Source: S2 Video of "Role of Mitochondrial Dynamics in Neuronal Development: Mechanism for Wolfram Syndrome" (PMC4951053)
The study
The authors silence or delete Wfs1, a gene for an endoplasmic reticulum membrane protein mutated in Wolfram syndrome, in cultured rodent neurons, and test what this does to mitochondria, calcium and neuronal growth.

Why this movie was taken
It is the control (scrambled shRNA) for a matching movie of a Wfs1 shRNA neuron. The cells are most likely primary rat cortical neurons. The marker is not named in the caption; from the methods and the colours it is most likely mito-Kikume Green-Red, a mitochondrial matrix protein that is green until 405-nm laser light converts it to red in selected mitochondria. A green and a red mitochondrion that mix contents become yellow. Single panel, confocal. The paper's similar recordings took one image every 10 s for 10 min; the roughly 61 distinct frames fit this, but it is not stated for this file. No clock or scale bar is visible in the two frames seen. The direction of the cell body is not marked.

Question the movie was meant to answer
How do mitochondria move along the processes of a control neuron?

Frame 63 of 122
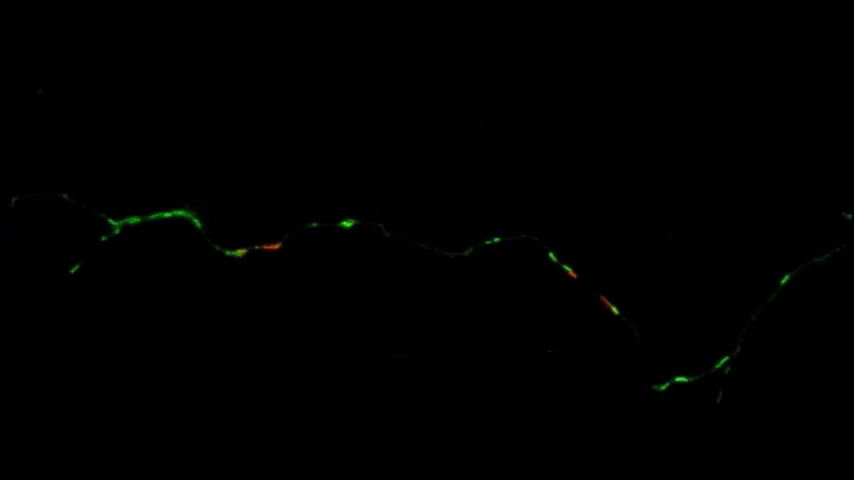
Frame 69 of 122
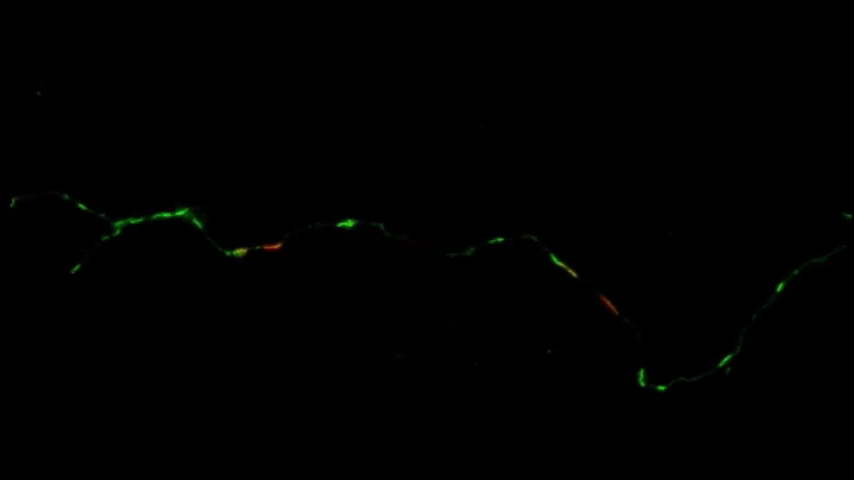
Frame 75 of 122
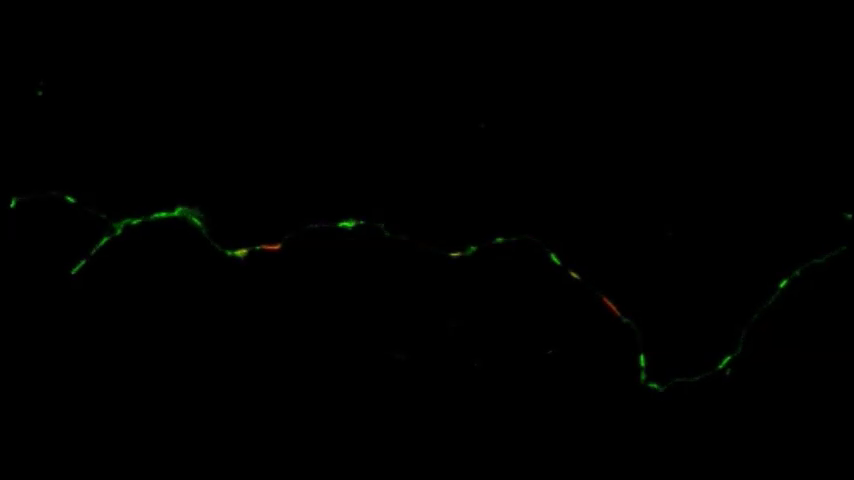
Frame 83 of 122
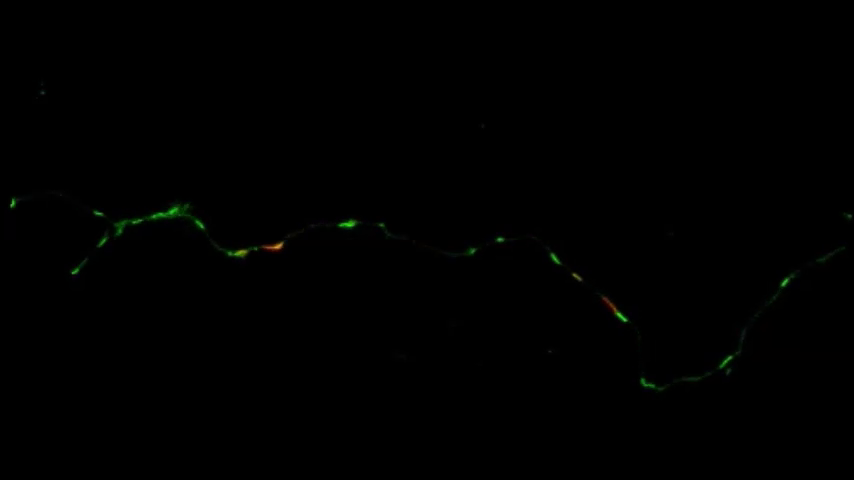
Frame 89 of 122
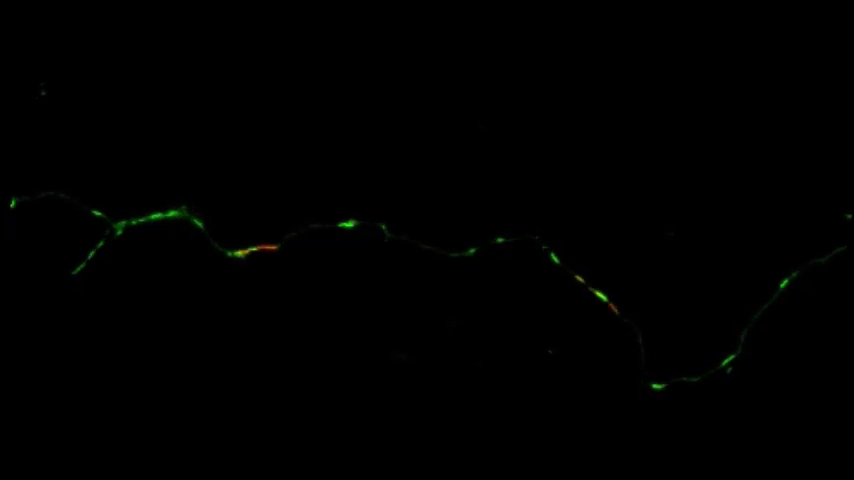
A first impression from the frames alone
A travelling mitochondrion fuses briefly with a parked one, mixes almost completely, divides from it and carries converted matrix protein away. Seen: a green organelle lies end to end with a distinct red rod (frame 66). Both become yellow-green (frame 69), then separate into two yellow bodies (frames 73-75). One stays yellow and parked while the other travels past the middle cluster and through the dense chain to the upper branch (frames 79-101). Overlap cannot explain a stable yellow resident with nothing lying over it. Established: transient fusion and fission are known in other cells. Inference: the traveller resumes its original direction, so a moving organelle can renew a parked one and export its contents over a long distance without losing its motor bias.

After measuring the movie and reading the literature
Moving mitochondrion fuses, splits and carries contents away
In one event in one control nerve cell, a moving mitochondrion briefly joined a parked one, evened out their contents, split from it, and a share of the mixed contents then travelled far along the process, much as earlier studies of nerve cells describe.

Neurons keep many mitochondria parked far from the cell body while others travel past. How the two groups exchange material is an old question. This control movie shows one such exchange nearly from start to finish, in one neuron.

The limits come first. No membrane marker, faster imaging or loss of fusion or fission proteins is available, so the machinery is untested. The amounts balance only roughly: 81-85% of the red and 86-96% of the green are recovered in the two daughters, and red was already falling while they were joined.

A green traveller comes up the slope, passes a parked red mitochondrion and stops against its far end. For two images they touch but stay distinct. In the next image the colours have mixed, and three images later they are apart. Both daughters have nearly the same colour ratio and similar amounts of each colour. The green mitochondrion beside them is unchanged, so it took no part.

Overlap cannot explain this. In the same movie green bodies lie over the red rods several times, making them look yellow, and the rods return to red. Here both bodies remain yellow once apart, the parked one in nine of nine images. Of eight meetings scored by eye on the two slope rods, one mixed clearly, and one (frame 57) is ambiguous.

The departing half moves left and merges for five images with another converted pair, which brightens and then returns to its former values. A yellow body then emerges and reaches the upper branch. That it is the same organelle is inference, about 80% likely: its ratio varies between images, and an equal swap would look the same.

Two parts of the first reading go too far. Keeping 'motor bias' rests on one event in a process of unmarked direction, and after mixing no one can say which daughter is the traveller. 'Renewal' was not measured. Also, from frame 91 a red fragment lies beside the parked yellow body without mixing.

The source paper shows this kind of event in Fig 1A and S1 Video and counts fusions and contacts, but does not describe this one. S3 has no converted mitochondria. The nearest paper opened reports transient fusion of moving with stationary mitochondria in fly axons; motile-to-stationary fusion was filmed in motor neurons, and full equilibration is assumed in a model. What is left is one clear two-colour example of a known process.

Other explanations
1. Overlap of separate red and green organelles: under 3%. For: overlap does give yellow here (upper f21, f33; lower f19, f41-63, f87). Against: in those meetings the red rod returns to red once clear, whereas here both bodies stay yellow after separating.

2. Two tethered pairs, each daughter a red and a green fragment: about 3%. Against: flat R/G 0.9-1.0 within the parked body, stable while it moves; it needs both organelles to break into equal halves. Not excluded below optical resolution.

3. Bleaching, reconversion or bleed-through: under 2% as the whole cause. For: total red falls 15-19% across the event. Against: green rises in the former red rod and red rises in the former green body within one image, while nearby bodies keep their colour.

4. The green resident was the partner: under 3%. Against: unchanged content.

5. The yellow body at the left branch is a fragment or swap from the left converted pair: about 15%. For: paths merge for five images, and its R/G afterwards varies (0.98-1.27 where clear). Against: the pair's totals and each member return to earlier values within scatter. An equal swap is not excluded.

6. Partial earlier exchange at f57: possible, within drift; it would not alter the main event.

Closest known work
Nearest: PMC4705540 (opened; Drosophila larval axons): 27 of 35 fusion/fission events were between moving and stationary mitochondria; bleached stationary ones recovered abruptly, always as a moving one passed; 17 of 23 recoveries were combined fusion and fission. Same: transient fusion of moving with stationary. Differs: one colour, fast movers followed only briefly. Left as new: only the two-colour balance between both daughters and the onward path of one, for a single event.

PMC3368829 (opened; motor neurons, mitoKaede): a highly motile organelle fuses with a stationary one (its Movie S3); by 21 h moving mitochondria carry both colours. No single fuse-split-depart sequence in the passages read.

PMC8216566 (opened): 'Space Station' model assumes passing mitochondria fuse briefly with stationary ones, equilibrate fully and separate. Same mechanism, as theory.

PMC4798454 (opened; abstract): in cultured cortical neurons about 1 in 14 contacts fuses, and fission typically follows fusion. Our 1 of 8 is too few to compare.

PMC2771091 (Liu et al. 2009, kiss-and-run) and PMC2686401 could not be opened.

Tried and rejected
First path trace used wrong coordinates, replaced in a check. Tight conservation of both colours was tested by one uniform method and holds only to within about 20%, so it is no longer claimed. Resident green mitochondrion as partner: rejected. Net exchange with the left converted pair: none found. Motor-bias claim: rejected, one event with unmarked polarity. An automatic detector of green passes flagged f19, f53, f83, f87, f89 on the lower rod and f21, f33, f35, f57 on the upper; it misses long stays and abutting contacts, so the count of eight is by eye. Automatic position picks at f73 and f95 fell on other organelles and were not used. A check failed on memory; rerun as a check.

